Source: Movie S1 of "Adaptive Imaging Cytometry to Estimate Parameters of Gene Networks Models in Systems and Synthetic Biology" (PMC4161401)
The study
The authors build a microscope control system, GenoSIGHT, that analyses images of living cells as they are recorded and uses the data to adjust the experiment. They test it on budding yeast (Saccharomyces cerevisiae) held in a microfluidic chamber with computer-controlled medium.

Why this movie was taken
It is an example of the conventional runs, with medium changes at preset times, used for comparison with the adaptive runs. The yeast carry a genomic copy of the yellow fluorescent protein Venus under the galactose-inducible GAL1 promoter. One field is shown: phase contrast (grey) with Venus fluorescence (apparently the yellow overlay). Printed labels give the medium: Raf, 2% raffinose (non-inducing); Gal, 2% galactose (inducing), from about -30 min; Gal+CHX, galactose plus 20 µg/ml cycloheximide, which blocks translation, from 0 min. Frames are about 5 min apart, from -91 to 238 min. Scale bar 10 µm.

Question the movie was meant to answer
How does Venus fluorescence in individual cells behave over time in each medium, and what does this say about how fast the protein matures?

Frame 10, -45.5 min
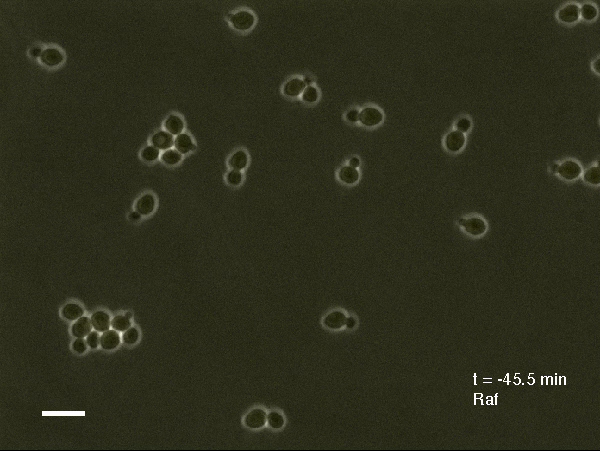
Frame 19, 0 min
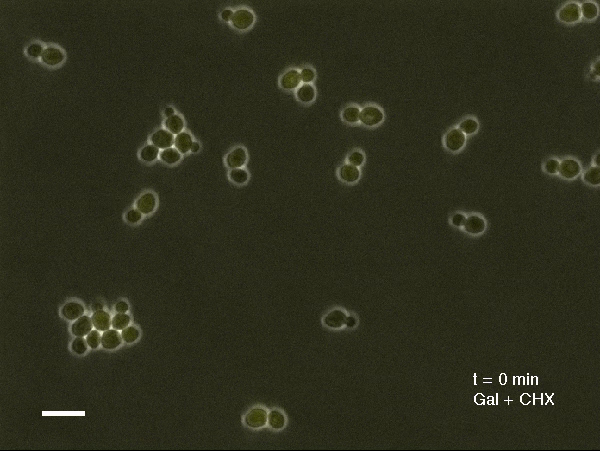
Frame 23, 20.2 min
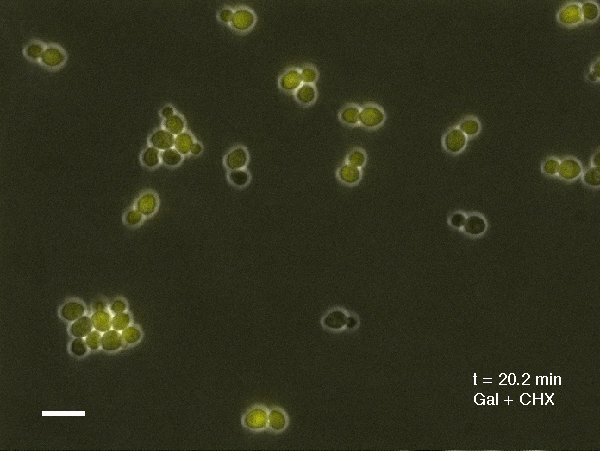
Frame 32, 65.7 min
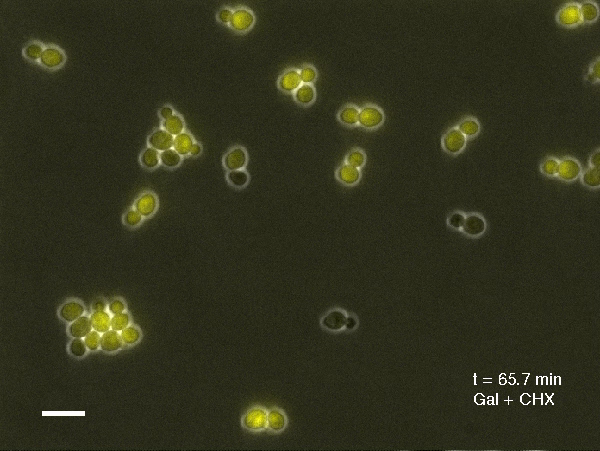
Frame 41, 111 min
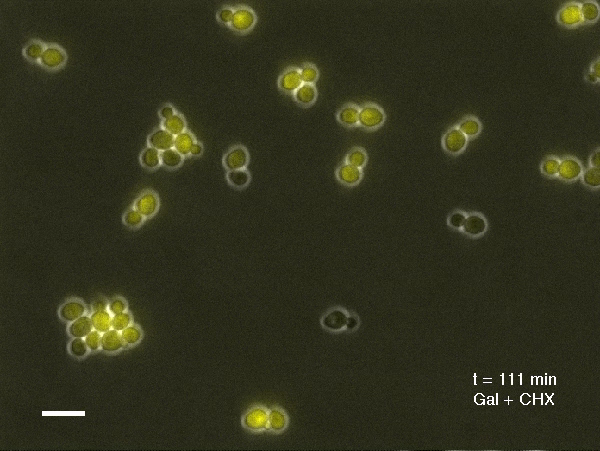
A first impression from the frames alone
Two cells that bud at about the same time respond to galactose in opposite ways. Both cells are unbudded at the start, show a small bud at about -45 to -35 min and have a growing bud at 0 min. Yet the top cell reaches a bright plateau while the right-hand cell stays nearly dark. Cell-cycle stage and active growth therefore do not suffice to explain failed induction. Possible causes are late or stochastic Gal3-Gal80 switching, low Gal2 transporter or Gal3, loss or silencing of the reporter, or a respiratory defect. Heterogeneous GAL onset is known in yeast, but here the cells are matched for morphology and medium.

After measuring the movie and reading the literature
A growing yeast cell that missed galactose switch-on
Of two yeast cells that began budding within about five minutes of each other, one switched on a galactose-driven yellow protein and the other made almost none before protein synthesis was blocked 30 minutes later.

What the movie cannot show comes first: there is no test of whether the dark cell carries a working reporter or would have lit up later. The cause is therefore inferred.

The paired comparison itself is real. The top and right-hand cells both start unbudded, show a notch at about -55 min and a clear bud by about -45 to -40 min. The dark cell's bud grows through the galactose period as fast as the other's (117 to 188 px against 84 to 142 px). Before galactose the two mothers have the same signal (about 8 units). At 60-100 min the top cell has gained about 133 units and the right-hand one 6. Four more cells that budded up to half an hour earlier all lit up, so this is 1 dark cell of 6, far below the 43-173 units of 20 responding bodies. The dark mother is smaller than the top cell but within the range of responders; a smaller cell, C, lit up. The first reader's limited conclusion holds for this one cell: growth and bud stage do not suffice for induction.

"Nearly dark" needs qualifying. This cell, its bud and another dark body brighten slowly for four hours in cycloheximide, by 13-15 units. I do not call this late induction. All three rise at the same absolute rate, and the late slopes of 27 brighter bodies extrapolate to a similar drift at zero brightness (0.046 +/- 0.022). With isolated bodies only, the estimate is inconclusive. Autofluorescence in this ade2-1 strain or slightly leaky translation would explain it.

Why did the cell fail? Responders became visible only 20-30 min after galactose, and translation was blocked at about 30 min, so a modest delay would lock a healthy cell dark. Published delay variation of about 18 min and touching cells in Movie S2 that light up about 78 min apart make this reasonable, though both concern glucose-grown cells. Against a smooth delay, responders here are tightly timed and plateau does not follow onset, and raffinose-grown cells are reported to respond fairly uniformly. Reporter loss, an all-or-none GAL state and a transporter defect remain open.

A second growing dark body, the daughter attached to lit cell E, hints that the state can differ within a pair, but glare from E confuses its faint signal.

Fig. 4C already plots a few near-baseline traces without comment, and variable GAL induction is well documented. This is a sound but modest example. The decisive test is a longer galactose exposure without cycloheximide, with a constitutive second colour.

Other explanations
1. Reporter lost or silenced, or a non-reporter cell: about 0.25. For: 20-fold deficit with no early step, and no intermediate isolated cells. Against: none decisive; Ebud, attached to a lit cell, shows the dark state can occur within a pair, but Ebud is not the right-hand cell.
2. Transporter (Gal2), Gal3, respiratory or general expression defect: about 0.2. Against a gross growth defect: bud growth in raffinose and early galactose equals the top cell's. Otherwise untested.
3. Dead or arrested cell: <0.03 for this cell; plausible for the 'mid' pair.
4. Focus, drift, illumination or stray light: <0.02; baselines match and local-ring subtraction does not change the result.
5. Small size or bud stage: disfavoured. Both lie within the responder range; mother area vs plateau rho 0.57, p 0.11 (n=9, so a size effect is not excluded but cannot account for a 20-fold gap since a smaller cell lit up); bud ratio vs plateau rho -0.07.
6. For the slow rise only: autofluorescence (strain is ade2-1; pigment fluorescence is established knowledge), leaky translation, or slow maturation. Not separable; slow maturation is unlikely because neighbours level off by about 60 min.

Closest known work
Nearest: PMC5293160 (opened by passages). Same: single-cell GAL time courses, isogenic cells diverge in onset, plateaus are cell-specific. Differs: variable lag there follows glucose; raffinose or glycerol history is described as quick and fairly uniform. Left as new: one bud-timing-matched exception after raffinose within a 30 min window.
PMC8373380 (opened by passages): GAL1pr-YFP, induced and uninduced subpopulations after raffinose in natural isolates when galactose is titrated; GAL3 sets the induced fraction. Differs: flow-cytometry snapshots after 8 h, other strains, no bud stage.
PMC4511807 (opened by passages): Gal1p-YFP initiation varies, fitted delay SD about 18 min, budding recorded; glucose depletion rather than raffinose.
PMC3723585 (opened by passages): cell cycle dominates noise at a synthetic tetO promoter; not GAL1.

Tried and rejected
- Late switch-on under cycloheximide from the slow rise: not supported; other dark bodies rise at the same absolute rate.
- Plateau set by onset time (smooth truncated delay): rho 0.10, p 0.68, against this version of my preferred reading (recomputed from rounded values printed before a check crashed).
- Stray light: local-ring subtraction leaves the right-hand cell unchanged.
- Slow growth, small size or bud stage as cause: checks.
- A check measured misplaced regions in Movie S2; replaced by a check (78 min, not the roughly 100 min first judged by eye).
- Literature searches on petite cells and on ade2 autofluorescence under cycloheximide found nothing direct.

